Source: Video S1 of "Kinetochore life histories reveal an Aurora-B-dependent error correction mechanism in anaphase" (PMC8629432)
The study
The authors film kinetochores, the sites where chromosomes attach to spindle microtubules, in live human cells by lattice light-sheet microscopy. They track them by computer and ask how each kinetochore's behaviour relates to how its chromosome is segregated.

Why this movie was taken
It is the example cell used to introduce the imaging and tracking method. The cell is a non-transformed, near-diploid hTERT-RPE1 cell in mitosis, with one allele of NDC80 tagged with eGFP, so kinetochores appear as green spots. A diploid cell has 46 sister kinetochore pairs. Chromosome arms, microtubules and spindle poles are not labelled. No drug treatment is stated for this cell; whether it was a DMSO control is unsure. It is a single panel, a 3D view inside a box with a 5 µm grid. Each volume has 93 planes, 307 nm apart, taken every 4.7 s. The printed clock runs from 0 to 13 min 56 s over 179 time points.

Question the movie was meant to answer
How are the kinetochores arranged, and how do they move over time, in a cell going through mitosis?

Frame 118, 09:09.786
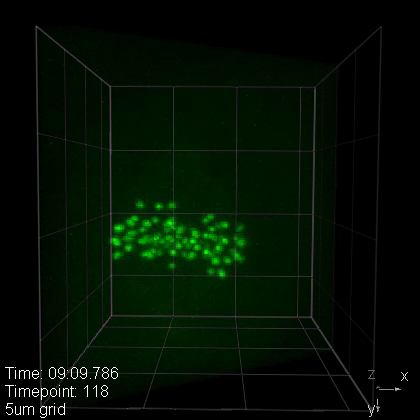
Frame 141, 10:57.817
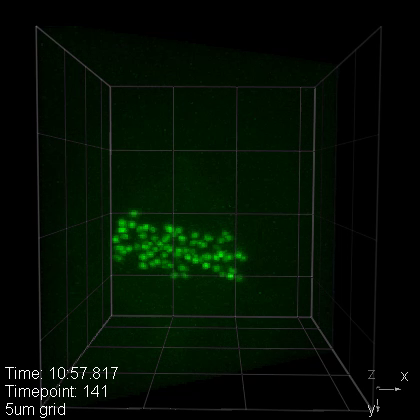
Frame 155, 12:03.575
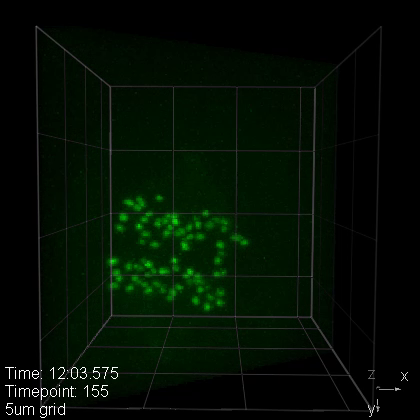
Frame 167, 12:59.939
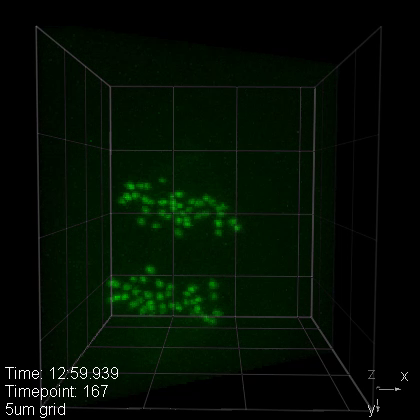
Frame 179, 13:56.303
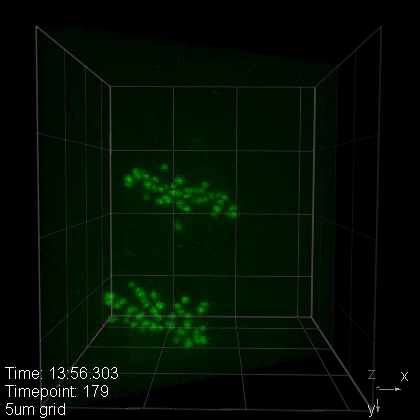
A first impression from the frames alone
One kinetochore first moves poleward with its set, then nearly stalls and is left behind alone. Frames show a kinetochore at the trailing edge of this set that advances only about half a micrometre from about 12:41 to 13:56, while its set keeps moving at about 1.4 µm/min. It is isolated by frame 173 and clearly alone at frame 179. Followed back tentatively through frames 153-163, it seems to have moved at close to normal speed before slowing. If so, this is a deficit that appears during anaphase rather than a failure to part. Merotelic attachment, whose opposing pull grows as the poles separate, would produce this (inference). Loss of attachment, weak poleward flux or a trapped arm are alternatives. The cell is non-transformed and no drug is stated, so this would be a naturally occurring segregation delay.

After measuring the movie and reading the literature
Kinetochore slows in anaphase and trails its set
In one dividing human cell, one chromosome attachment site moved off with its group, then slowed to about a third of the group's speed and was left behind alone, a lag that the source paper appears to draw as an unlabelled line in Figure 1C.

What cannot be settled comes first. Why this kinetochore slowed is untested: microtubules and arms are unlabelled, and my shape test failed to pick out the laggard in mmc5, so the roundness of this spot says nothing about merotely. Everything below concerns one kinetochore in one cell.

When sister chromosomes part, kinetochores normally travel to the poles in two compact sets. Here one kinetochore of the upper set drops behind. It is unambiguous from about frame 167 to the end and can be seen as a dim spot beside a brighter neighbour from 164. In frames 164-179 the sets separate symmetrically at about 1.2 nominal um/min each with no drift, while this kinetochore advances at 0.45, about a third. Its gap reaches 2.0-2.7 set standard deviations. Perspective inflates distances; scaled to the authors' plot the speeds are nearer 0.9 and 0.3 um/min, so the first reader's absolute speed is too high while the observation stands.

The claim that it first moved normally now has better support. A joint fit with fixed spot width follows it back to frame 152: about 1.5 nominal um/min to frame 158, like its set, then about 0.6. Swapping it with its bright neighbour would not change this, but brightness varies and a third spot cannot be excluded. The deficit therefore probably appeared during anaphase.

Mild merotely is the favoured cause by analogy: the source links lag to a spectrum of merotely and found most lazy kinetochores unstretched, and a review gives the same account. A trapped arm or a weak fibre fits the track as well. The movie ends before rescue or failure.

Lag recurs in 3 of 3 other movies, all chosen for it; this time course is clear in 0 of 3.

The source paper uses this cell. Figure 1A labels a different, lower-set kinetochore as transiently lagging. Figure 1C plots the cell's tracks, and one isolated grey line goes flat from about 100-110 s to the end, roughly 2 um behind its set. It matches this kinetochore late on; earlier it moves more than my track does and crosses another line, so the match is incomplete. The text I read does not comment on it. The paper then makes such 'lazy' kinetochores its subject, finding them in 18% of control cells and mostly corrected.

So this is a real lagging kinetochore of a kind the source reports and probably plots. Only its late onset might add anything, and it rests on a single case.

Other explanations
1. Arm trapped or still entangled with its sister: FOR, fits movement then stall. AGAINST, nothing specific; arms unlabelled. About 20%.
2. Few microtubules or partial detachment: FOR, the spot is dim, and PMC5966435 reports that reduced occupancy slows anaphase A and raises merotelic laggards. AGAINST, dimness may be depth or rendering. About 15%.
3. Depth movement or projection: FOR, one 2D perspective view. AGAINST, the authors' tracked axis positions for this cell include one isolated plateau at matching late times and distance. Under 5%.
4. Identity switch: very unlikely from 167 on. Before 164 about 20% that a third spot was followed, which would remove the early-movement claim; a swap with the bright neighbour would not.
The remainder is unassigned.

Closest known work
PMC8629432 (source, opened): same cell, late track apparently plotted and unremarked; defines the phenomenon. What is left as new: only the early-move-then-slow time course of this one kinetochore. PMC10082326 (review, passages opened): human anaphase laggards are mostly transient and ascribed to unbalanced merotely; no such single time course in those passages. PMC5966435 (passages opened): in RPE1 cells low microtubule occupancy slows anaphase A and raises merotelic laggards; drug-induced. PMC8668953 (listing only, not opened). PMC8595644 (tried, not in the collection).

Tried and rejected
Drift, general slowing of the set, repeated frames and saturation: checked and rejected. Free-width fitting before frame 164 was unstable; one longer script returned nothing; fixed-width joint fitting worked. Elongation as evidence against merotely: withdrawn, because the measure missed the positive case in mmc5. Sister identity, metaphase oscillation and sister distance: not measured, since pairs are not separable in this projection. Reading the spot as the one marked in Fig. 1A: rejected on position.

